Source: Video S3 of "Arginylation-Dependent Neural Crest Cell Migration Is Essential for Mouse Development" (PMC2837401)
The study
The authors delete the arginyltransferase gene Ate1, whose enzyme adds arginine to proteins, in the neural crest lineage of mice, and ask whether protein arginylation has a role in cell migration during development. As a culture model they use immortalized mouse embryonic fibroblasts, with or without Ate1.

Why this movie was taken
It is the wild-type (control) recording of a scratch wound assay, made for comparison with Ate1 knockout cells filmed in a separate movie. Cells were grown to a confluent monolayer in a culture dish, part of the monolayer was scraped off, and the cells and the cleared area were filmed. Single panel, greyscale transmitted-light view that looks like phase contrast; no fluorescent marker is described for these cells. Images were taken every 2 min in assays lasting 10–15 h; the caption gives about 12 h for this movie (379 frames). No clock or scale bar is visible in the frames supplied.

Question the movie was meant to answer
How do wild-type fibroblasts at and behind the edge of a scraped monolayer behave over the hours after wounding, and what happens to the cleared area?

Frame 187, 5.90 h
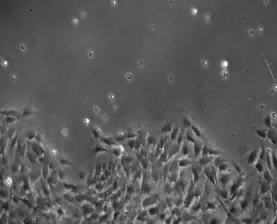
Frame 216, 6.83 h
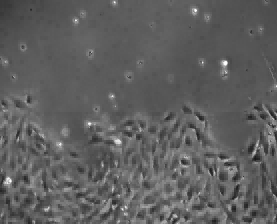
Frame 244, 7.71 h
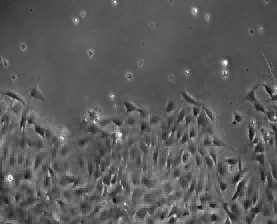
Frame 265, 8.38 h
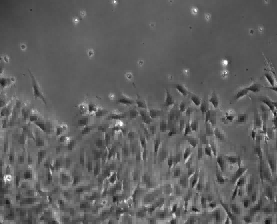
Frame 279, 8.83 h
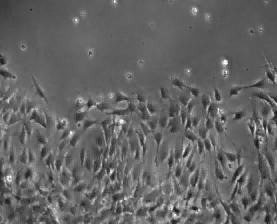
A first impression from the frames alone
The filled recess persists as an oval territory of flat cells ringed by slender cells. Seen: at 5.9 h this ground is an open bay with a few isolated dark, nucleus-like spots in its pale floor and small, packed cells on its flank toward the central group. By 8.83 h, and most clearly at 9.59 and 11.08 h, it is an oval patch of faint, well-spaced cells. Bright-edged slender cells run along both sides and arch over its wound-facing end. The patch stays in about the same place to 12.00 h while cells ahead keep migrating. Inference: a few strongly spread cells probably filled the bay, and the former flanks remained as its border. Closing a concave bay may therefore leave a lasting domain of different density and alignment, with the border cells perhaps under tension or compression. The notes mention curved cells around flat areas but do not link the oval to the earlier recess.

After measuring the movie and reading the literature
Closed wound bay becomes an oval cell patch
In one film of wounded mouse fibroblasts, one inlet in the cell sheet's edge closes and is seen for about three hours as an oval of flat, well-spaced cells, but the ground under it came from several places and equally pale patches formed where there was no inlet.

When a fibroblast sheet is scraped it refills the bare ground unevenly, leaving inlets between groups that run ahead. The first reader noticed that one deep inlet, open at 5.9 h, is later an oval of flat, well-spaced cells edged by slender bright cells, and suggested that the inlet's shape had been preserved. There is one such oval, in one movie; the other two wound movies cannot test it.

The oval is real. It is seen in clear frames from about 8.7 h to the end and in the sharper printed last frame. Its interior has about two thirds to three quarters of the texture of the strip on its right. It does not simply stay put: the base is fixed, but its cells advance about 21 px from frame 279 to 379, like their surroundings.

Where does it come from? One floor cell can be followed by eye from the open bay into the oval, and one cell from the left rim is seen crossing the mouth. Image flow, which follows regions and not single cells, puts 25-31% of the oval's ground in the open bay, 24-27% in the central flank and the rest elsewhere, under four settings. All five points on the right border trace back to the packed flank. So the border half of the proposal holds and a floor-only interior does not. In the reader's favour, few points cross the right border later (3 of 180 and 7 of 133), so the full refuting condition, mixed origin plus free exchange, is not met.

Is an inlet needed? No. At frame 350, 11 of 48 same-sized boxes, the oval included, are as pale or paler, and most of the palest tiles came from ordinary monolayer. Nor is it enough: the ground of the second bay is not flat at that time. The link with earlier bare ground fades by the end, and the oval's alignment matches its neighbours by frame 350. Against my own account, the oval expands no more than the field, so spreading as the cause of its paleness is inferred.

The paper reports speed and adhesion, not front shape, though it prints the frame. Spreading behind a front, distinct closure of concave edges and immobile frontiers between fibroblast domains are known. The likeliest account is an inlet filled from floor and flanks, leaving a patch beside a dense stream. Tension or compression is untested. Interest is low.

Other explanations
1. Bay shape leaves a lasting domain, about 12%. FOR: overlap in place; floor cell A ends inside; little exchange at the right border; texture correlates with that of the tile's origin at 187 (rho 0.40 at frame 300, 0.26 at 350). AGAINST: rho falls to 0.17 (p 0.09) at 376; no link with same-place texture at 187 (0.05, -0.08, 0.05); most of the palest tiles at 350 come from well-textured monolayer; the ground of the second bay is not flat at 350 (texture 20.3); the alignment difference fades. So 1 of 2 bays leaves such a patch. Neighbouring tiles are not independent, so p values are optimistic.
2. Bridging of the mouth by a tensile arc or purse string, about 20%, compatible with the main account. FOR: one cell seen crossing, roof curved. AGAINST: no actin or myosin signal, and the roof keeps advancing.
3. Spontaneous alignment domain of spindle cells that happens to lie there, about 30%, overlapping. FOR: equal alignment and paleness elsewhere. AGAINST: the border strip traces to the former flank.
4. Compression or focus artefact, under 3%.
5. Division or death filling the bay: not assessed; debris lies at the mouth.

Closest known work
Nearest: PMC5990758 (passages read): in a migrating epithelial sheet, cells spread and density falls from bulk to front. Same: flatter cells behind the front. Differs: epithelial, averaged across the front, no bay. LEFT AS NEW: only the history of one fibroblast bay and its dense border strip.
PMC12527913 (passages read) and PMC10482382 (passages read): in MDCK cells concave edges close by purse string or actin cable, convex edges by crawling. Same: concave inlet. Differs: epithelial, and the passages read do not follow the closed ground.
PMC10019763 (passages read): myoblast sheets keep stationary defects; it cites Elsdale's immobile frontiers between aligned fibroblast domains. Same: persistent borders. Differs: confluent sheets, no wound inlet.
PMC8478414 (not opened, abstract opening only): embryonic fibroblasts in confined circles.
No hit described a closed inlet leaving a flat-cell oval; the search covers only titles and abstracts of open papers.

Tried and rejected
Template tracking lagged behind visible cells (round-trip errors up to 9.2 px) and was not used for conclusions. Flow round-trip errors were 0.3-3.1 px, but the overlay showed offsets of 5-10 px from nuclei, so small round-trip error did not prove single-cell identity and flow is read only as regional. My earlier statement that cell B and roof cells G and H were traced as individual cells was withdrawn. Spot density is weak (1.4-2.2 per 1000 px on bare ground). No micrometre scale was used.

